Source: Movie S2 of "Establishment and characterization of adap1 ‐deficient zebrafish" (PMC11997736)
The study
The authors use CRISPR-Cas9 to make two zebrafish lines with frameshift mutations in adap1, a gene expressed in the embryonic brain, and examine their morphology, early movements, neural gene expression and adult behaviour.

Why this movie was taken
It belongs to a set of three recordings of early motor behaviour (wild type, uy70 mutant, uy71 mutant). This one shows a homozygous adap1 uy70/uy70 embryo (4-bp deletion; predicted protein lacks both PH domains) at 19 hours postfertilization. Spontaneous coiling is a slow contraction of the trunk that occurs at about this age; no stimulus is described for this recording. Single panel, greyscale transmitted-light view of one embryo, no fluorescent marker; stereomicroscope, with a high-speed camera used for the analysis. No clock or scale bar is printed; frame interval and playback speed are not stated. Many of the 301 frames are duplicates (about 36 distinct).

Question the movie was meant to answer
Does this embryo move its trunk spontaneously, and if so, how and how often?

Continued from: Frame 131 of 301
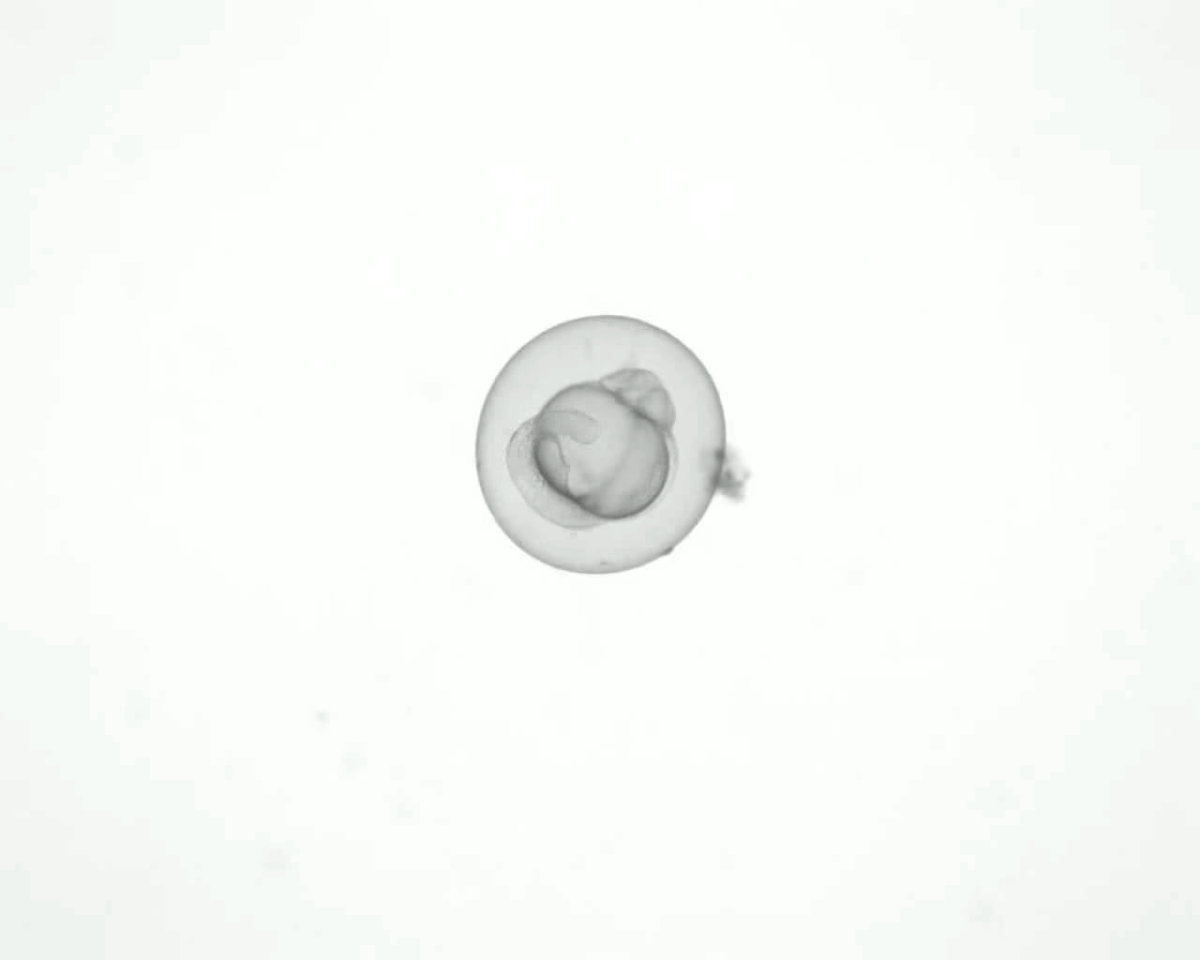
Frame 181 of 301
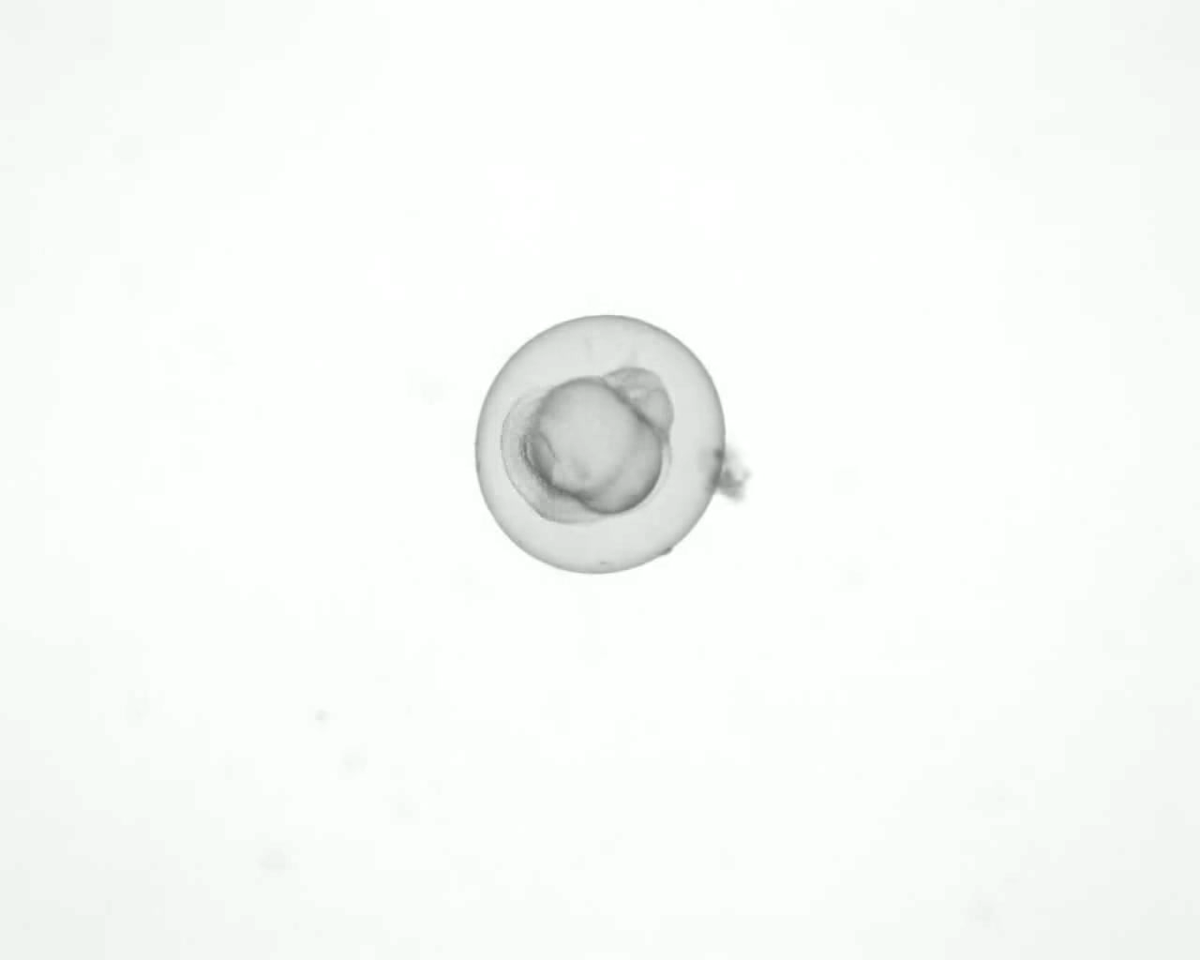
The mutant's trunk finishes its second burst, relaxes slowly back along the yolk's circumference, and then begins a third contraction in the last few frames. The opening movement ends within a few frames. The tail strip then shortens, fades and disappears from the yolk's face, while the trunk settles into a longer, smoother arc and the yolk slips back toward its earlier place. Most of this happens early and then slows, as expected when muscle tension falls and elastic tissue recoils against fluid drag.

This fast-then-slow pattern is the same as after the first coil, which supports reading both bursts as contractions followed by relaxation. The trunk ends almost in the posture it held before the first coil.

From about frame 177 the near-still trunk moves again: its inner border darkens, its somite texture sharpens, its outline draws inward and the speed rises with almost every step. This is probably motor neurons firing again, about 54 frames after the previous onset. This mutant's muscle can evidently relax as well as contract, and soon be driven again.

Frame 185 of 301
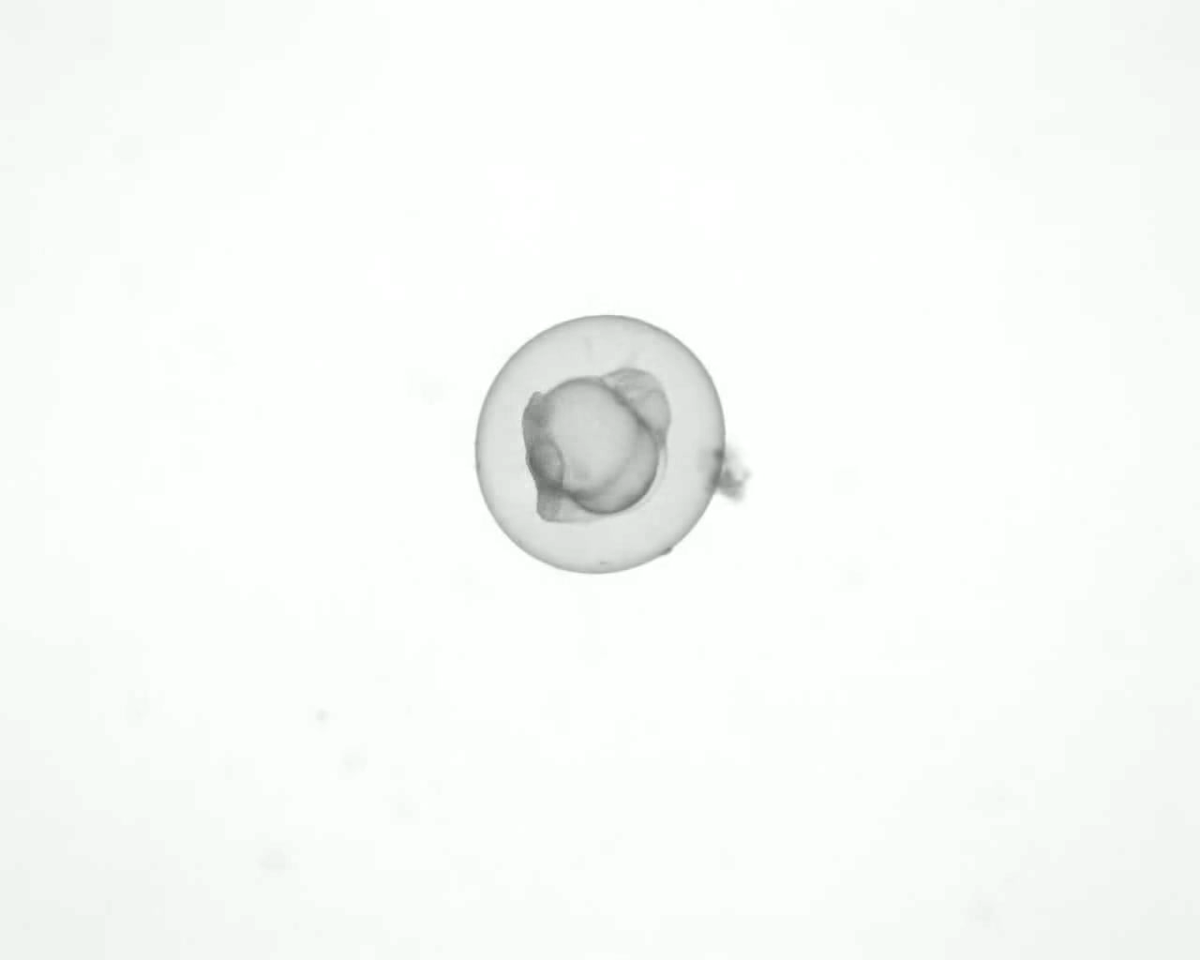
The mutant's trunk coils deeply again, so its spinal motor circuit has fired another burst after the muscle recovered. The broad arc beside the yolk draws inward at every step, ending as a narrow, dark band with a sharp corner at each end and the oval of the yolk extension between them. The darkened inner border in my last note was the start of this contraction.

The whole visible trunk folds together, and the yolk and head are drawn slightly toward it, which fits near-synchronous motor neuron firing onto somite muscle.

The posture closely repeats the first deep coil, and the yolk shifts the same way, suggesting that the same side contracts again. The outward burst came between these two, so the embryo has probably bent to one side, then the other, then back to the first. Opposite bends toward or away from the viewer can cast similar outlines, however, so the sides cannot be named. This coil began about 120 frames after the first; without a known frame interval that is a count, not a rate in time.

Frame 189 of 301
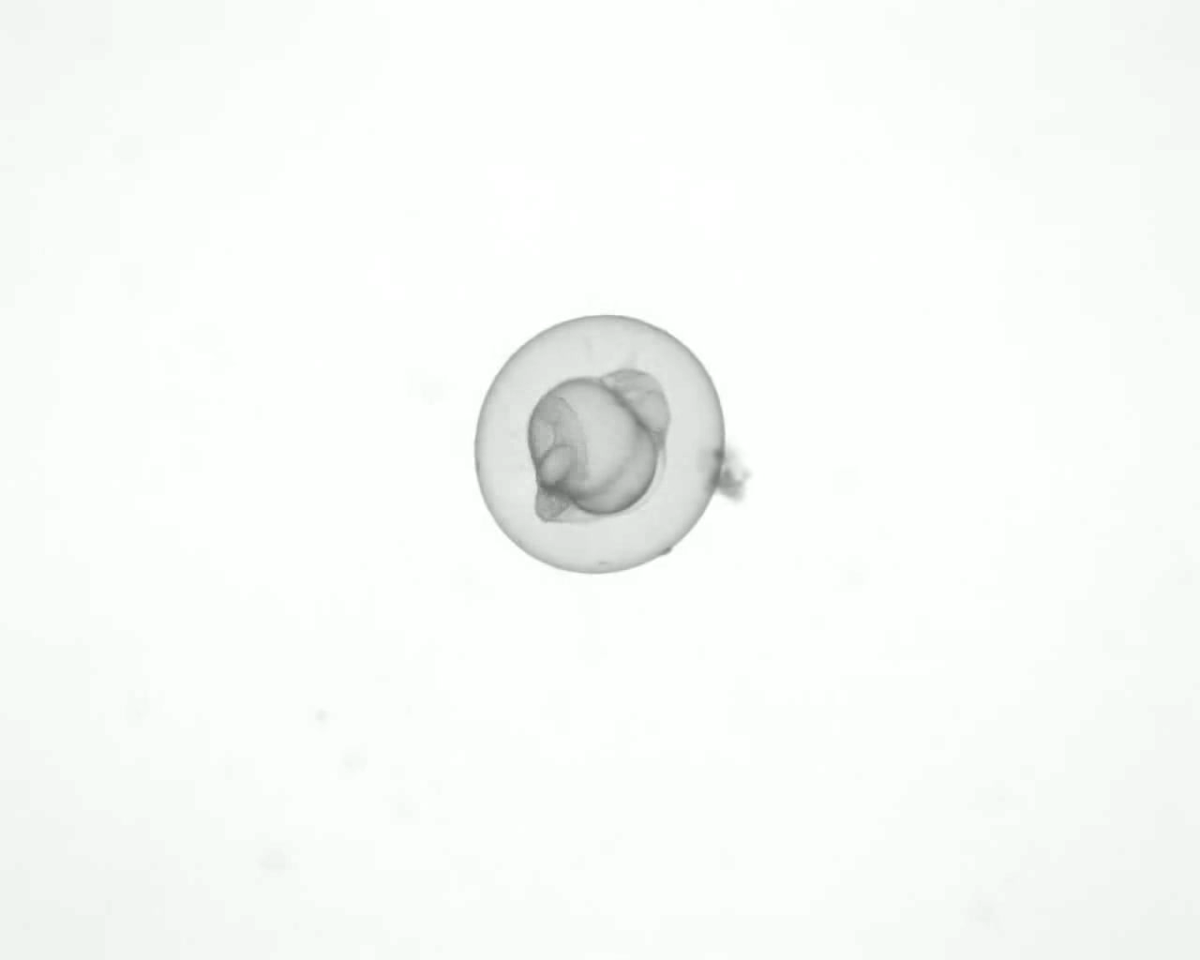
The mutant's coil is carrying its trunk past the yolk margin and across the yolk's face, so the active somite muscle is probably still shortening or holding tension under continued motor neuron input. The narrow, dark band first darkens at its end nearer the head, then broadens and pales as its inner edge advances over the yolk without reversing. The last step is smaller, so the swing may be nearing its limit. The oval of the yolk extension at the sharp bend becomes clearer and tilts, as expected if the folded trunk carries it round in depth. Head and yolk are pulled only slightly toward the trunk, so the trunk is again bending by itself.

The posture sequence matches the first coil closely, over about the same number of frames, so the same motor neurons and the same side were probably recruited in the same pattern. The match is close but not exact, and the quiet spell before this coil differed in length from the one before the first, so I count it as a separate event. With the outward burst between the two, the sequence fits left-right alternation.

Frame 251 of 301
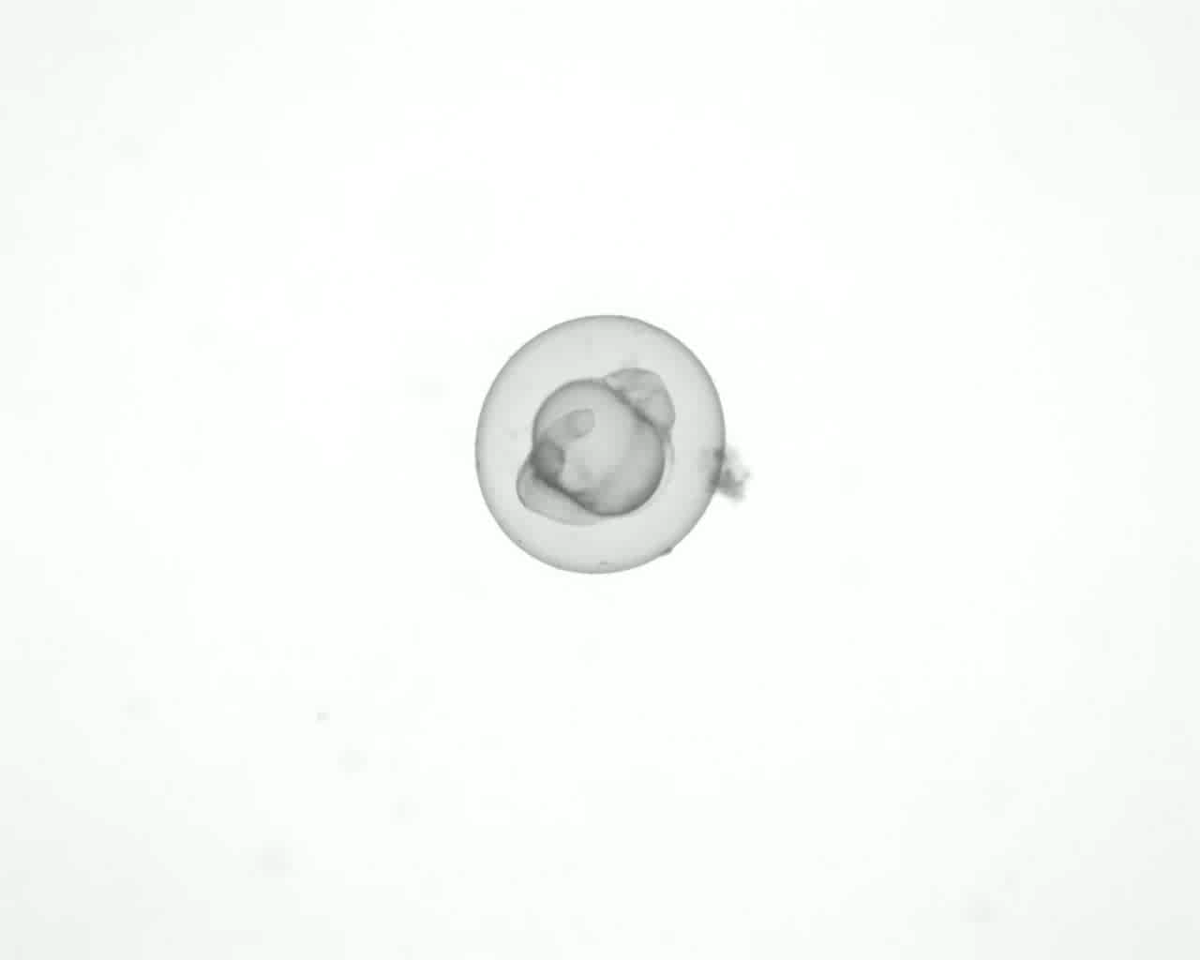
The mutant's coil reaches its limit, relaxes slowly until the trunk is almost still, and then a new burst begins in the last few frames, probably a contraction of the opposite side. The broad tissue first advances farther over the yolk, so the limit I suggested in my last note came too early. It then narrows into a strip with a rounded end, most likely the posterior trunk and tail turning from broadside to a narrower view. The sharp bend rounds out, the yolk slips back to its earlier place, and movement almost stops, all as expected when muscle relaxes and tissue recoils against fluid.

From about frame 249 the trunk suddenly bulges away from the yolk and the tail tilts. Recoil that had already run down should not restart, so motor neurons have probably fired again.

The sequence repeats the first cycle, but the wait differs: about 72 frames separate the onsets of inward coil and outward burst here, against about 66 in the first cycle. That variation is what a biological pacemaker would show.

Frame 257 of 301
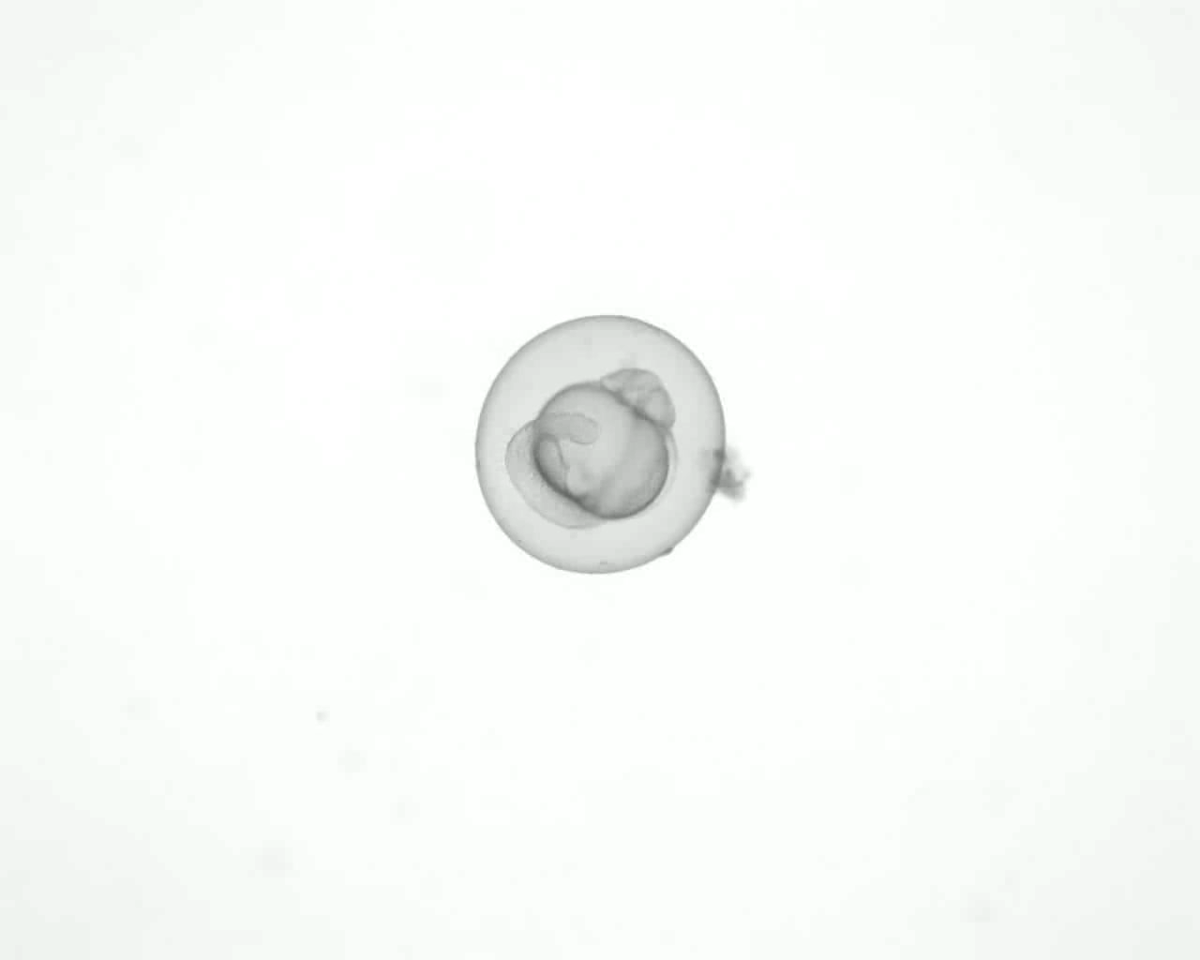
The mutant's trunk swings outward in its fourth burst, most likely because somite muscle on the side opposite to the last coil is shortening. The trunk bulges away from the yolk into a broad, rounded arc, and the dark disc of the yolk extension thins to a curved edge as it turns from end-on toward side-on. The movement keeps nearly the same speed throughout, with no run-down of the kind seen in the slow recoil before it, so continued motor neuron drive fits better than passive unfolding.

The tail strip turns and lengthens but remains hooked over the yolk. The yolk shifts slightly away from the bulging trunk, the reverse of its movement in the inward coils, while the head stays nearly still, showing that the motion is confined mainly to the trunk and tail.

This burst closely repeats the second one in direction and posture. It makes the pattern inward, outward, inward, outward, as expected if the two sides of the spinal cord take turns. A sharp release of tension on the first side is a less likely alternative.

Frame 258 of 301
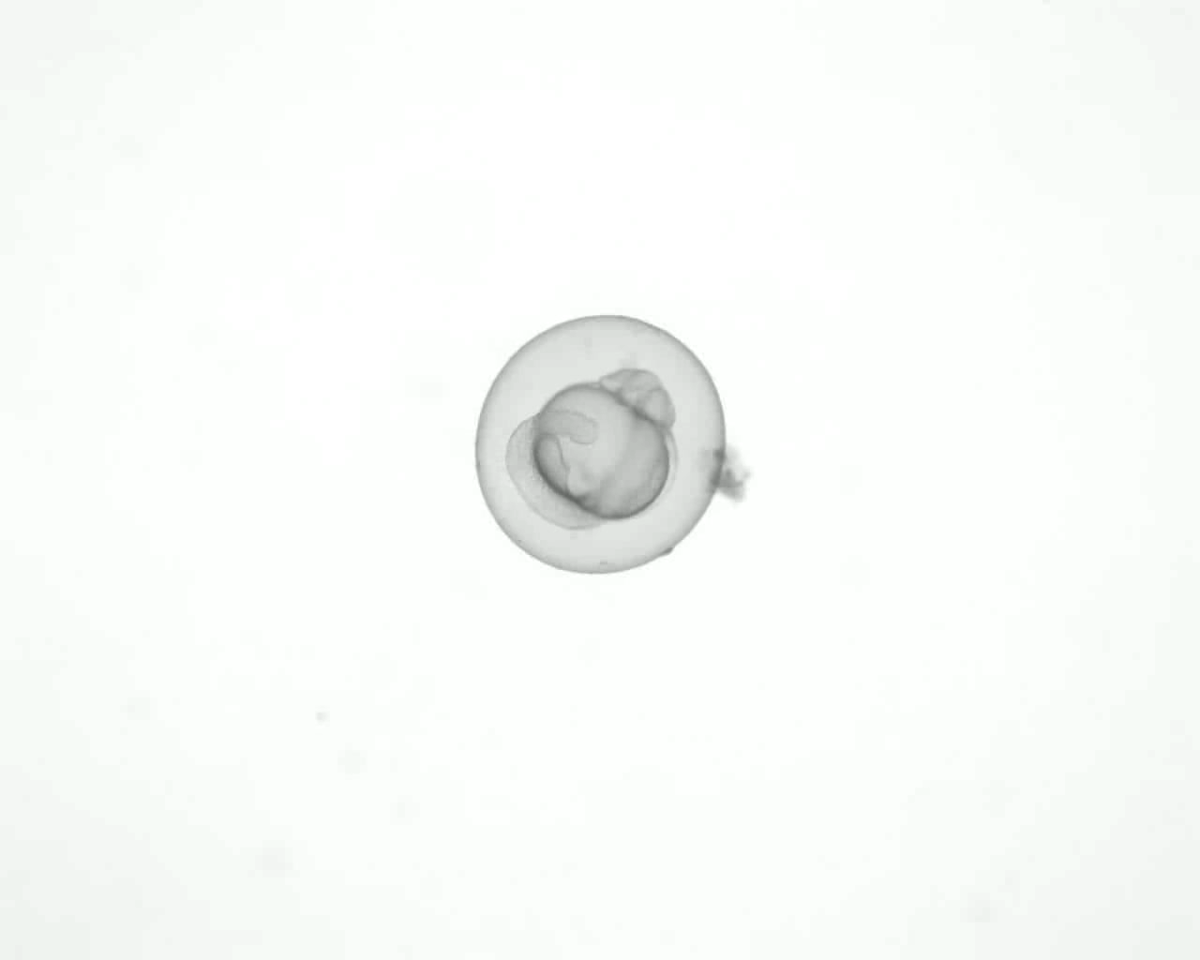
The mutant's outward burst is losing speed but has not stopped, so muscle drive is probably beginning to fall while the trunk is still being carried outward. The rounded arc beside the yolk spreads a little farther toward the tail end. The tail strip arches slightly more over the yolk with its blunt tip dipping, and the edge of the yolk extension at its base becomes a little longer and smoother. The head stays in place.

Tail and trunk still move together, the free tail carried by the bend and slowed by fluid and contact with the yolk. A small roll of the body or residual activity in posterior muscle would give much the same outline, and one short step cannot separate them.

The second burst passed through the same posture, with the same tail dip, before the trunk went on to relax slowly. This step therefore fits the late part of a contraction better than a lull within recovery.

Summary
Coiling at this age is known to arise in the spinal cord, where gap-junction-coupled neurons fire together and motor axons activate young somite muscle. This adap1 mutant makes four bursts of trunk movement. It starts by settling, probably after a coil that began before the recording, and is almost still by about frame 40. The trunk then folds deeply and swings across the yolk (onset about frame 57), relaxes slowly, and bulges outward in a second burst (about frame 123). After another slow relaxation it folds inward again (about frame 177) and outward again (about frame 249), then relaxes until the end.

Each burst starts abruptly from near-stillness, lasts roughly ten to fifteen frames, and is followed by about 50 frames of slowing return. The yolk shifts slightly toward the trunk in the inward bursts and away in the outward ones, returning close to the same place each time. The bursts are therefore probably contractions of alternate sides, each followed by relaxation and elastic recoil. Motor output reaches muscle, and recovery follows, despite the predicted loss of both PH domains.

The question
Yes, this embryo moves its trunk, with no stimulus described. It does so by fast bends in alternate directions, while the chorion stays put and the head moves little. Left and right cannot be named because the bends turn in depth. There are four bursts in 301 frames, with onsets about 66, 54 and 72 frames apart. The repeats are close but not identical and their timing varies, so replayed footage is unlikely. Real time is unknown, so no rate per second follows. The wild-type and uy71 movies, also 301 frames each, show about nine and ten bursts. If the frame intervals match, this embryo coils at less than half their pace. One embryo per genotype cannot show whether adap1 matters, and any maternal adap1 product could mask a requirement.

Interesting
1. The lower burst count is not shared by the other allele: the uy71 embryo bursts about as often as wild type. Slightly different age, temperature or embryo-to-embryo variation may explain it better than loss of Adap1, though an allele-specific effect is possible. Confidence is high for the counts and low for the cause. Time-stamped recordings of many staged siblings would test this.

2. The bursts seem to alternate in direction, and the waits are uneven: 54 frames before an inward burst, 66 and 72 before outward ones. The uy71 embryo shows a similar long-short pattern. Each side may have its own pacemaker, with the inhibition or excitation between them not quite balanced. Confidence is moderate for alternation and low for the unevenness, which rests on three intervals here. Calcium imaging of left and right motor neurons, with the embryo viewed from above, would test this.

3. The trunk stops short of a common rest posture: it is still partly folded before the outward bursts (frames 122 and 247) but extended before the inward ones (frames 56 and 176). Residual muscle tension, or the tail catching on the yolk, could hold it. Confidence is high for the postures and low for the cause. Imaging muscle calcium in dechorionated embryos would separate these.

